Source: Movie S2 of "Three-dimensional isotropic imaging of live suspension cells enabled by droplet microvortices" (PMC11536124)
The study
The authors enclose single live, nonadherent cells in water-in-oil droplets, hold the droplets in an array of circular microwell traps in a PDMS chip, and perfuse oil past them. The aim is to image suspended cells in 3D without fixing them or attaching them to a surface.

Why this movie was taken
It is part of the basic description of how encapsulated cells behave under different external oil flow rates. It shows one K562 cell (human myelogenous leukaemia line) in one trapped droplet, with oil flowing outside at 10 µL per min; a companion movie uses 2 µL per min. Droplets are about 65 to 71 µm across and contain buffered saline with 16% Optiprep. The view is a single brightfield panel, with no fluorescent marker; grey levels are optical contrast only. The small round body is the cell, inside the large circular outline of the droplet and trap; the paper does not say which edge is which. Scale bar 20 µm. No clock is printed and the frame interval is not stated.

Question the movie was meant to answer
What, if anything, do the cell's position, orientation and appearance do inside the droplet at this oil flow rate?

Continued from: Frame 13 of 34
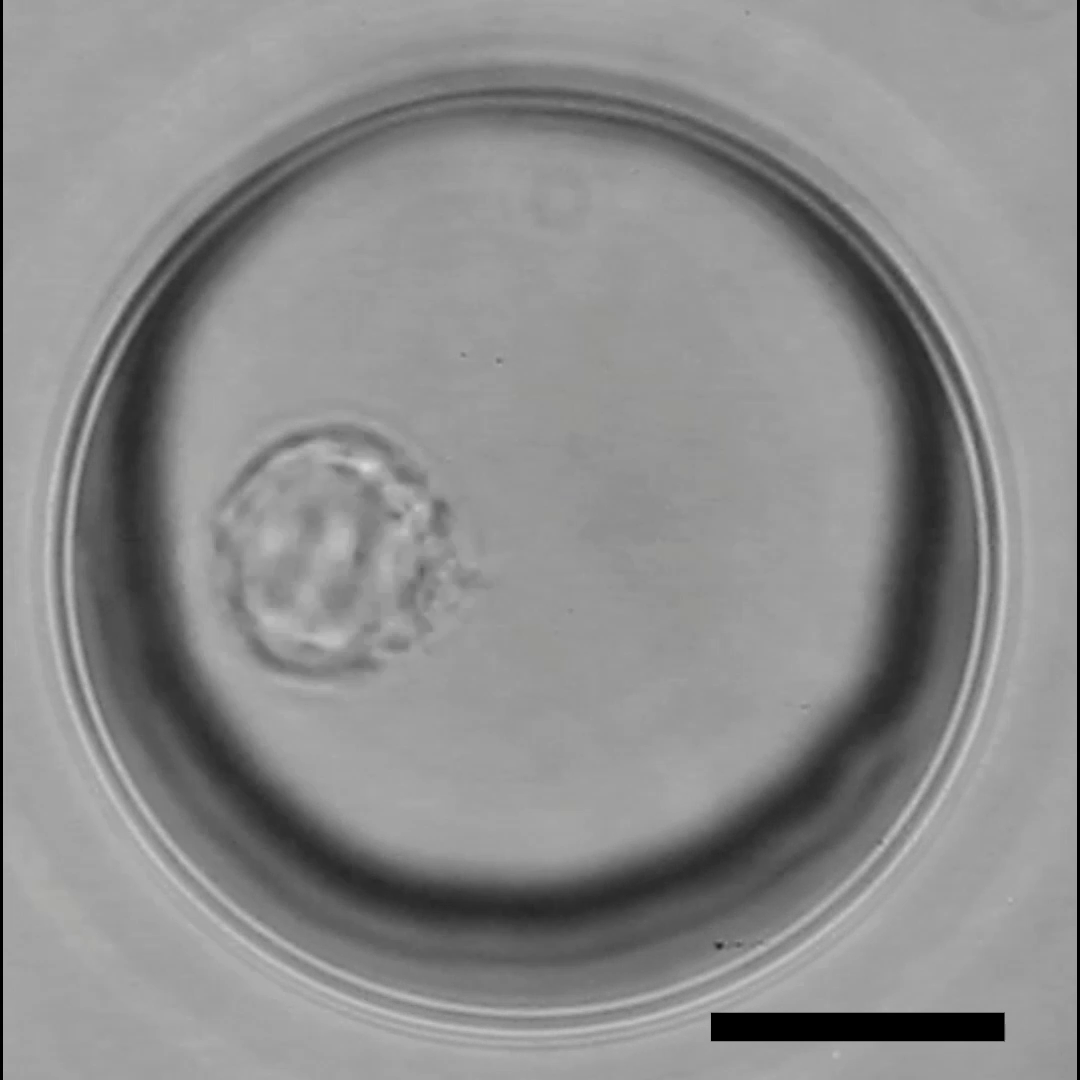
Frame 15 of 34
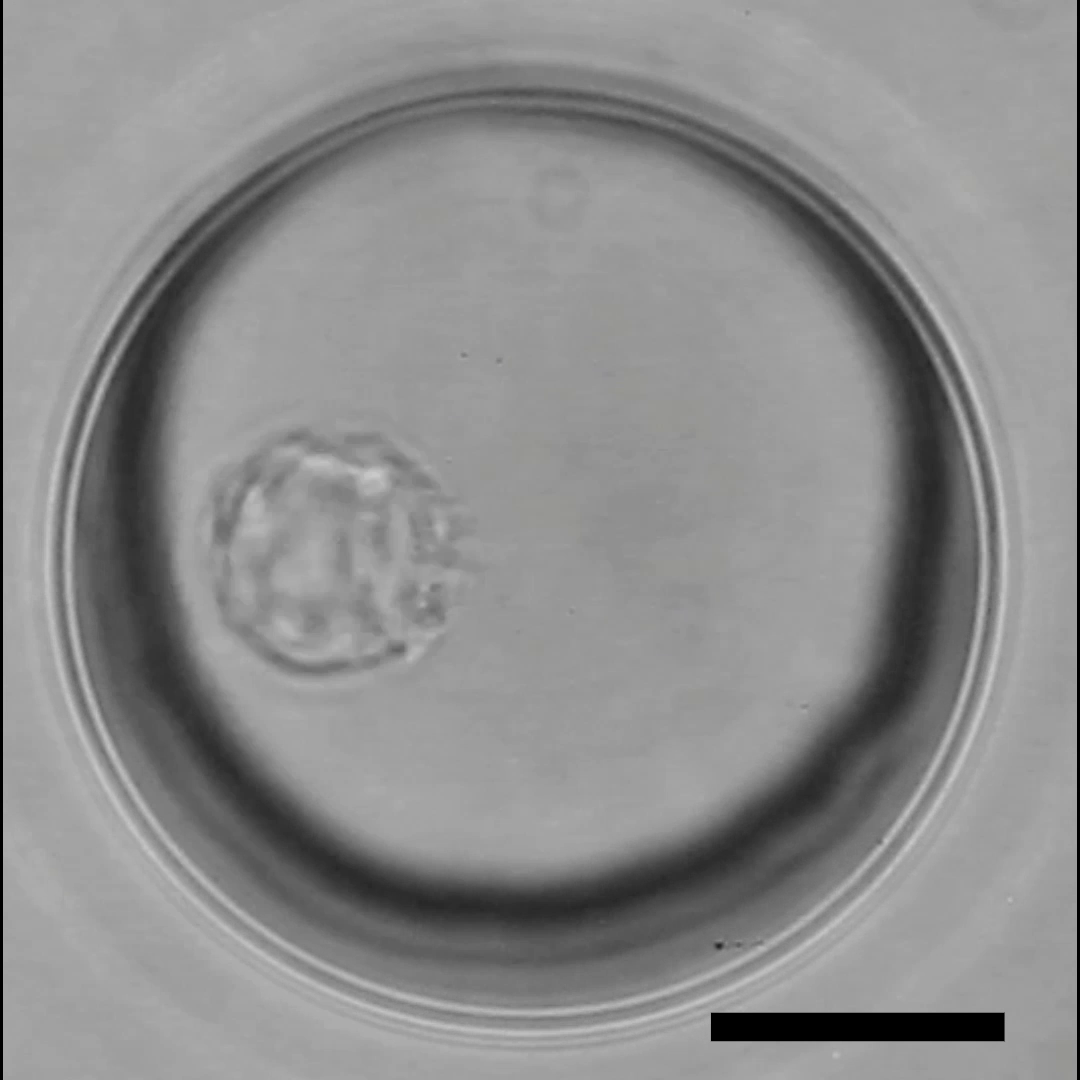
The cell has probably rolled a folded part of its surface back into profile, while its polar cap still faces the droplet centre. The ragged tuft at the pole first shrank to a short fringe on a rounder outline, as a dark band came into focus between the main body and the cap. One frame later, fine hair-like projections spread across the pole beside a cluster of dark granules.

The margin became scalloped on one flank first, then on the opposite flank and the side facing the droplet edge, with an inner boundary beneath. These two sections best match frames 2 and 3, so three views have now returned in order, each twelve frames after its first showing. This is the best evidence yet that rotation re-presents lasting membrane relief. Individual folds still cannot be matched, and twelve frames may not be one full turn, because faster turning could be undersampled. Cortical contraction could also wrinkle the membrane repeatedly, but the ordered return and the cell's unchanged size and place make rolling without transport the simpler reading.

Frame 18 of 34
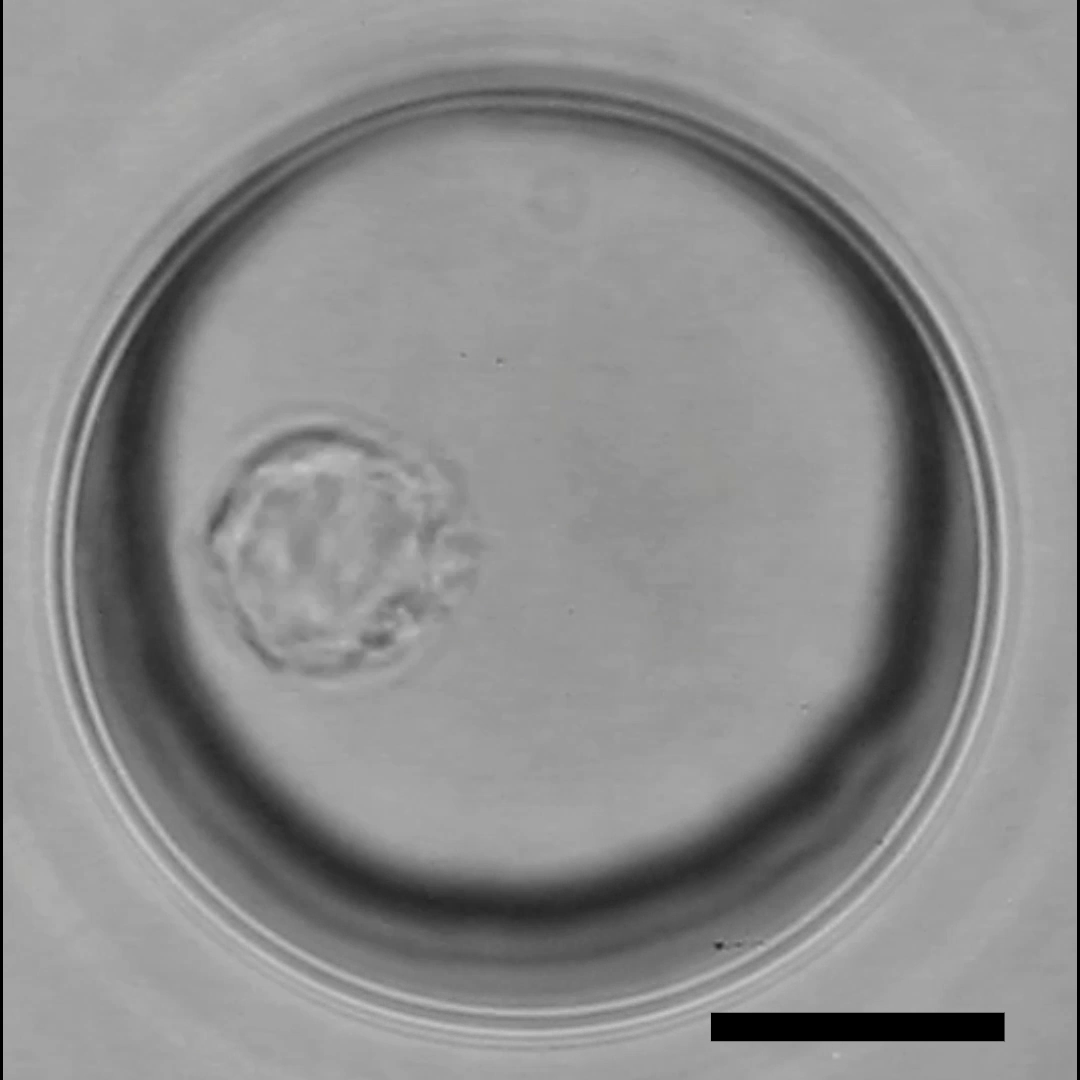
The cell is probably still rolling in place, with different stretches of its folded surface passing through focus. Its outline was most angular one frame after the last note, with a small corner-like bump toward the droplet edge. It then rounded, and one flank is now a smooth arc while the margin facing the droplet edge stays slightly faceted. The pole changed from compact dark granules to soft, finger- or lobe-like projections, probably microvilli, ruffles or small blebs seen from another side.

The bright spot beneath the margin facing the droplet edge also came back, beside the corner as at frame 4, and has begun to slide along the margin in the same direction as before while dimming. A dark granular cluster now sits beside the pole. The whole section matches frame 6, again twelve frames earlier, although the projections are stronger this time. Dark granules also appeared on this same side of the pole at frames 15 and 16, so either granules ring the cap, or part of the change is local cortical reshaping. The cell's centre and its 16–17 µm body width are unchanged, so it still is not carried around the droplet.

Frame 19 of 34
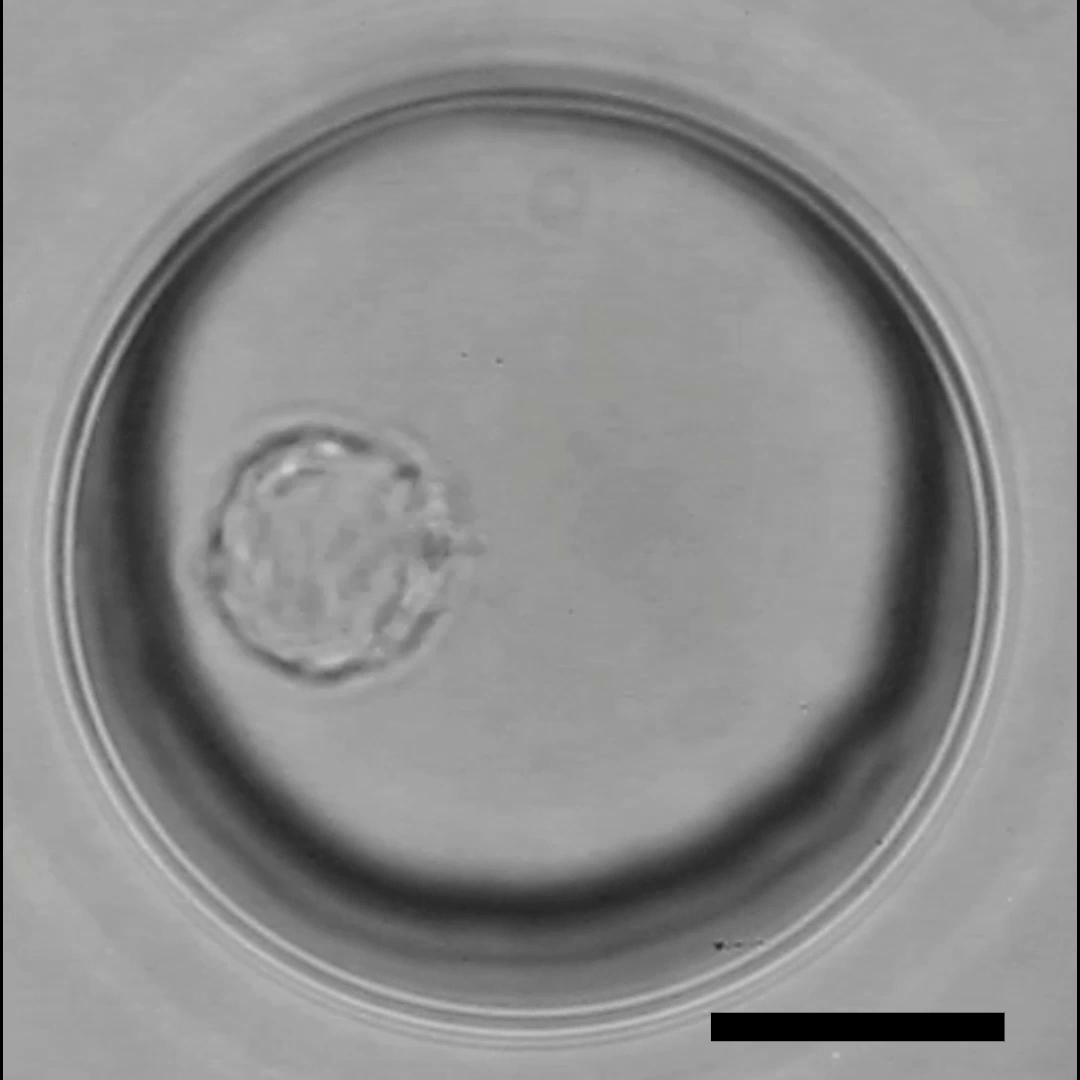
The cell has probably rolled on again in place, replacing the tangled section of the last frame with one that cuts cleanly through its body. The dark granular cluster beside the pole is gone after a single frame, and a nearly continuous, rounded margin encloses a smoother interior. A curved inner boundary now lies beneath the margin there, setting off a granular pocket; this could be the edge of an eccentric nucleus or a membrane fold. At the pole, the soft lobes have given way to a compact dark spot and a narrow projection reaching about 2 µm into the saline, perhaps a few microvilli or a ruffle seen edge-on.

The section as a whole matches frame 7, twelve frames earlier, although a granular cluster still showed beside the pole then, so the repeat is close but not exact. The order of views now repeats as well as single features, which strengthens rotation over random cortical reshaping; a distinct, notched cap two frames from now, as at frame 9, would strengthen it further. The cell still shows no net transport or clear size change.

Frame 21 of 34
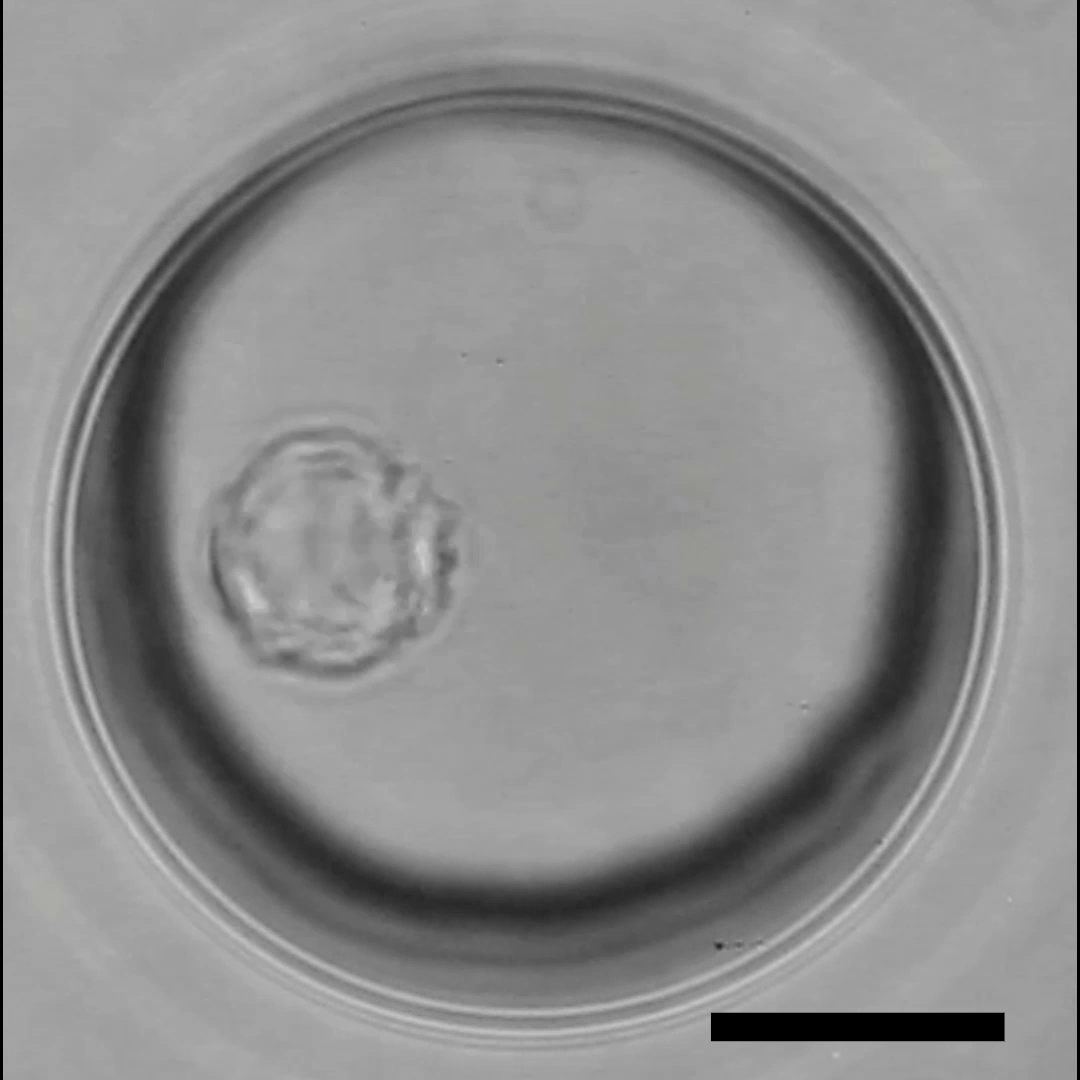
The cell has probably rolled its cap back into profile, as the repeating-turn idea predicted. One frame after the last note the outline was nearly round, with bright patches deep to the margin and only a faint fringe at the pole, as at frame 8. Now a cleft on one flank separates the body from a granular cap, which carries a bright band beneath an edge of dark granules. This matches the notched cap at frame 9, so both steps repeat the earlier round after twelve frames.

The bright spot opposite the cap brightened again after dimming around frame 19. Since frame 16 it has travelled about 6 µm along the margin facing the droplet edge, in the same direction as in frames 4 to 9. A spot that makes the same gradual journey twice is more likely a structure carried round by the cell than a chance effect of focused light. Its small steps from frame to frame also make large hidden turns between frames less likely. Cortical contraction could pinch a cleft, but would not readily reproduce both features together. The cell still stays in place at about 16–17 µm.

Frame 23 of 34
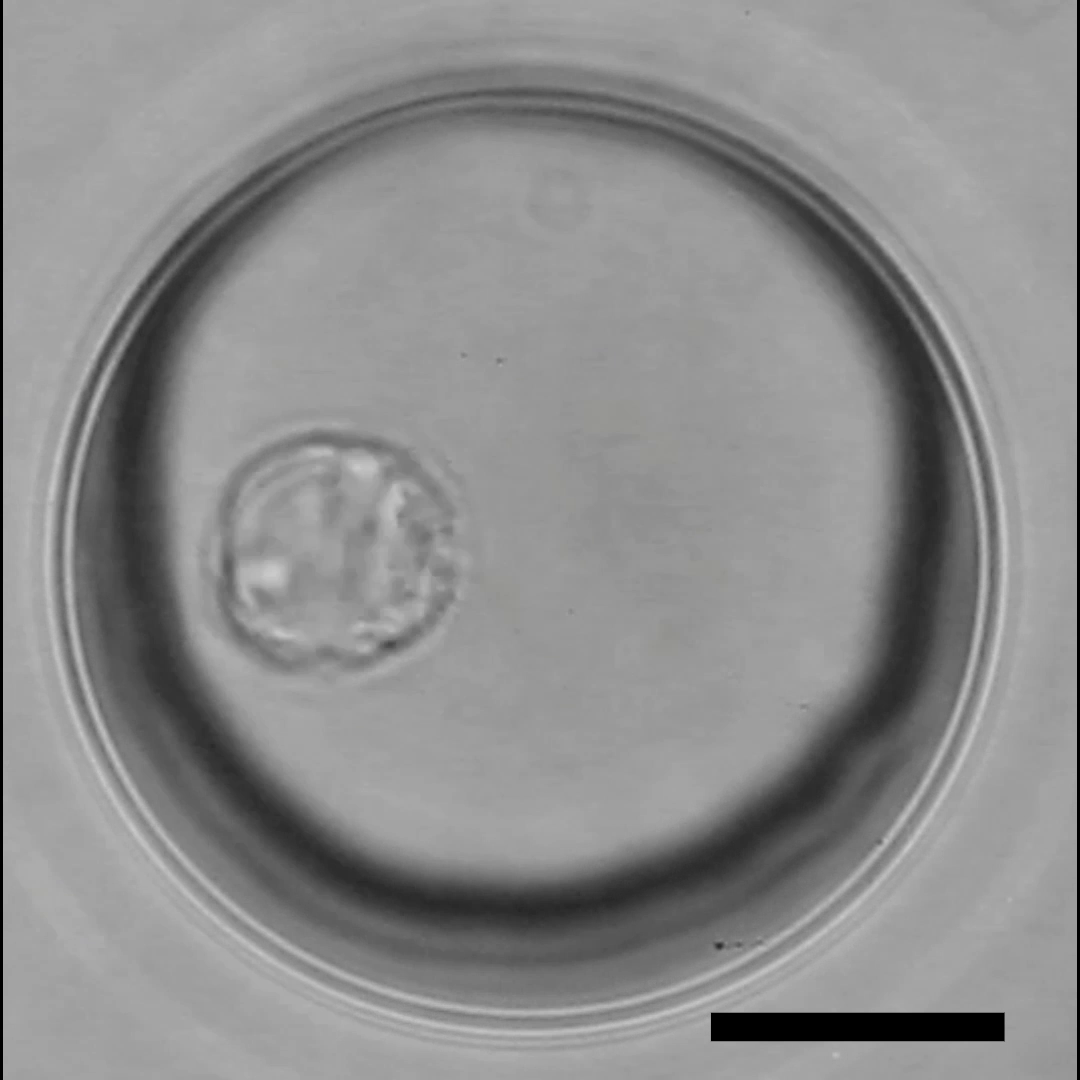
The cell has probably rolled the cleft beside its cap out of profile, and the order of views matches the earlier round closely. One frame after the last note, the cleft remained as a one-sided notch, with a dark streak along the cap, as at frame 10. Now it has closed into a nearly circular outline, leaving a bright curved line between body and cap and a faint granular fringe, as at frame 11. The bright spot opposite the cap is present throughout and again moves inward from the margin by 1–1.5 µm, so it is more likely a lasting refractile structure or fold than chance focusing.

Both views return after twelve frames, like those before them. Repeated order is hard to explain by random cortical contraction, although extra whole turns between frames cannot be excluded. A small indentation on the opposite flank is probably a separate fold, since the cleft would need about half a turn to reach there. The cell still stays in place at about 16–17 µm.

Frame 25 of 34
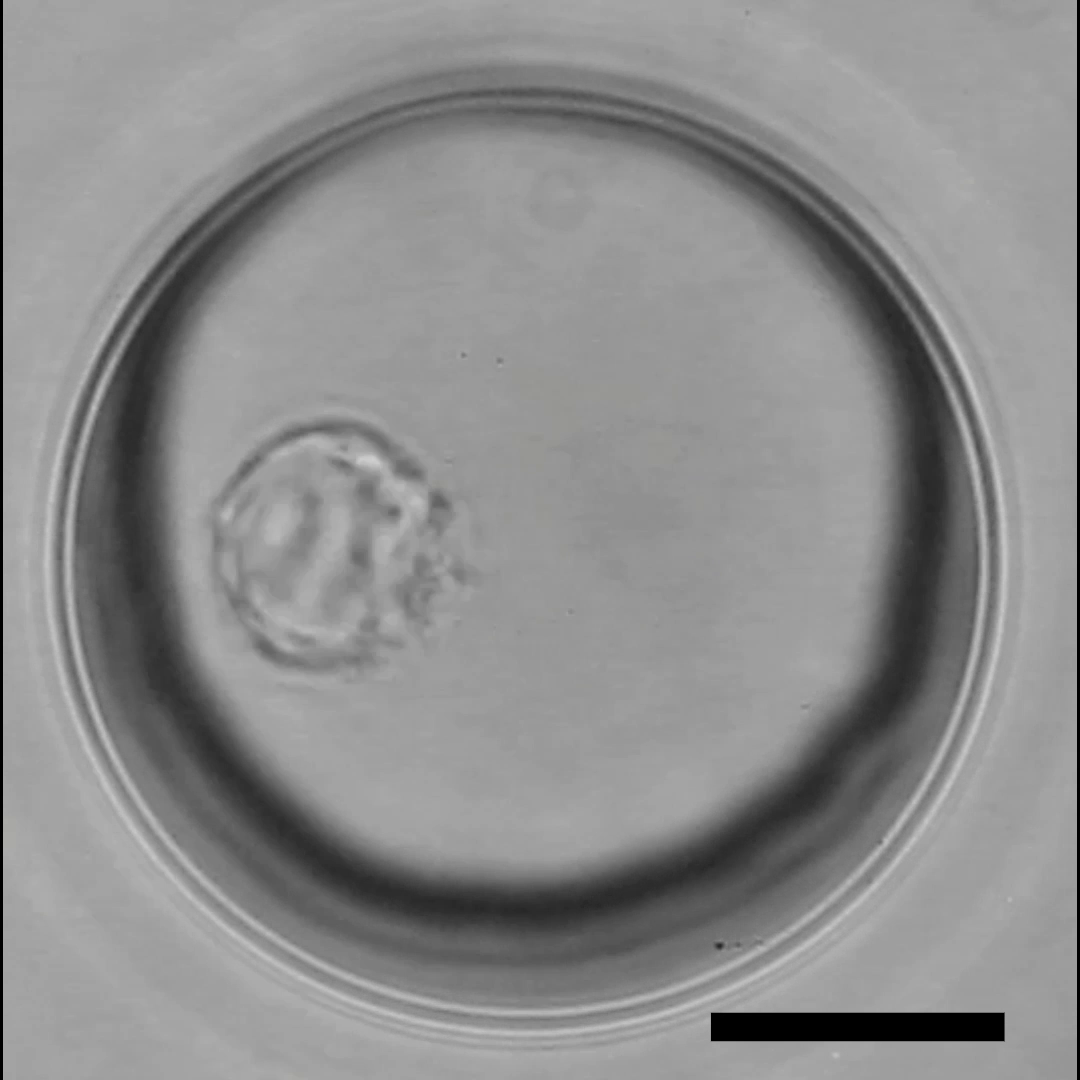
The cell has probably rolled the roughest side of its cap into focus again, completing the sequence seen around frames 11 to 13. The circular outline first gained dark granules and a faint tuft at the pole. It then opened into a broad, ragged pole with fine projections reaching into the saline, while the opposite body stayed smooth. The bright spot near the droplet edge faded, and paired bright patches now lie deeper in the cell, as at frame 13.

Surface and interior returning together, in order and twelve frames later, favours a nearly rigid turn over fresh blebbing. If twelve frames are one turn, the cell rolls about 30° per frame, carrying surface far from the axis roughly 4 µm, enough to replace an optical section. Extra unseen turns remain possible. The projections probably persist through a whole cycle, which suits microvilli or stable folds, though without a frame interval short-lived blebs cannot be excluded. The cell still shows no net transport.

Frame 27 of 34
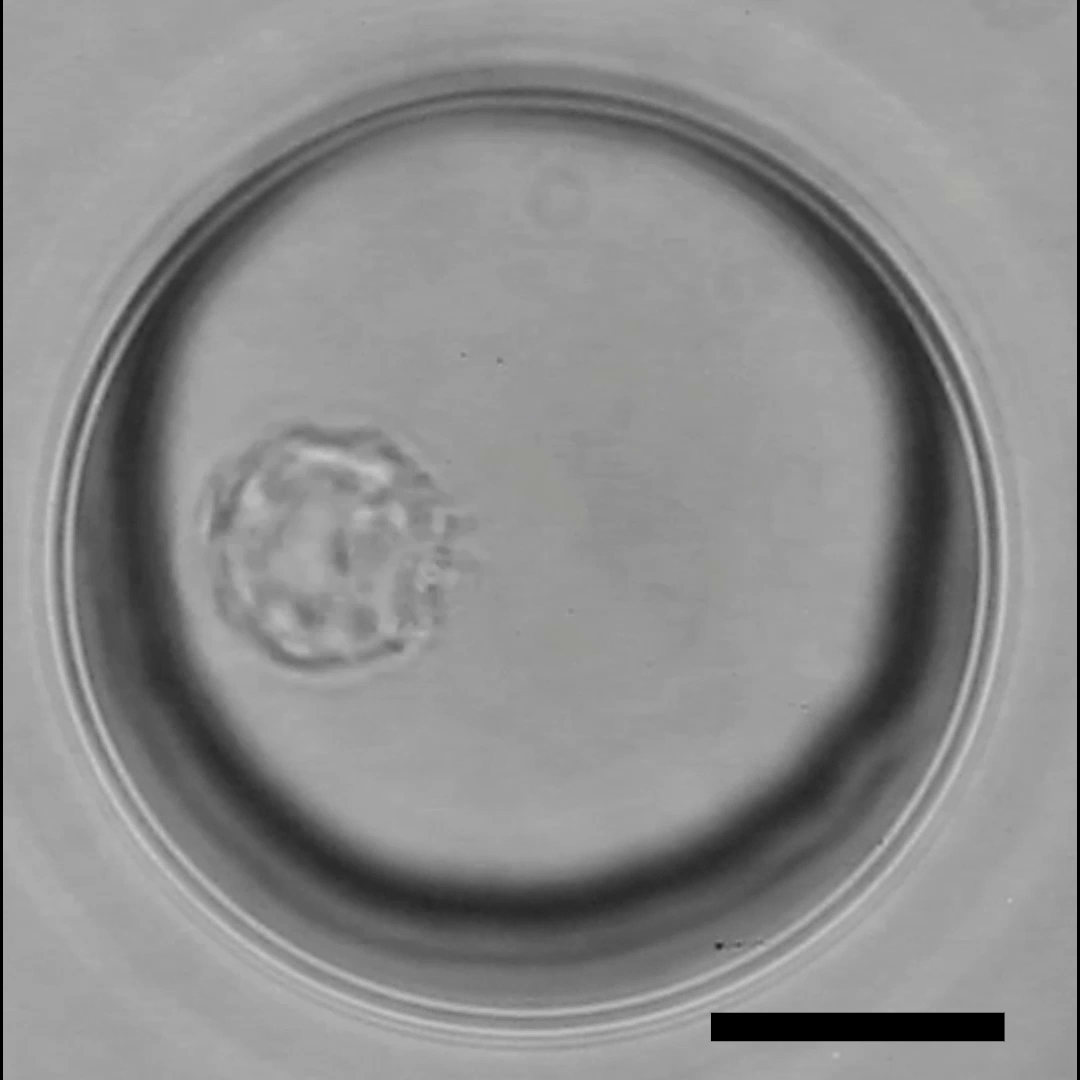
The cell has probably rolled its folded surface back into profile, a third showing after those around frames 3–4 and 15. The ragged pole first shrank to a short fringe on a rounder outline, while one flank became scalloped. The opposite flank then turned wavy, the margin facing the droplet edge looked doubled over a curved inner boundary, and fine hair-like projections spread across the pole. This order matches frames 14 and 15, twelve frames earlier, although the dark band between body and cap is less distinct this time.

Two intervals of about twelve frames suggest a nearly steady turn. At this scale viscous drag dominates and inertia is negligible, so steady rolling needs continuous torque, probably from recirculating saline driven by the outside oil. In other droplet devices, viscous traction at the interface sets up such a flow and spins the enclosed cell (PMC8304737), but without a no-flow control that remains inferred here. Cortical contraction may still adjust individual folds, but it need not explain the recurring sequence. The cell keeps its size and off-centre place, turning without net transport.

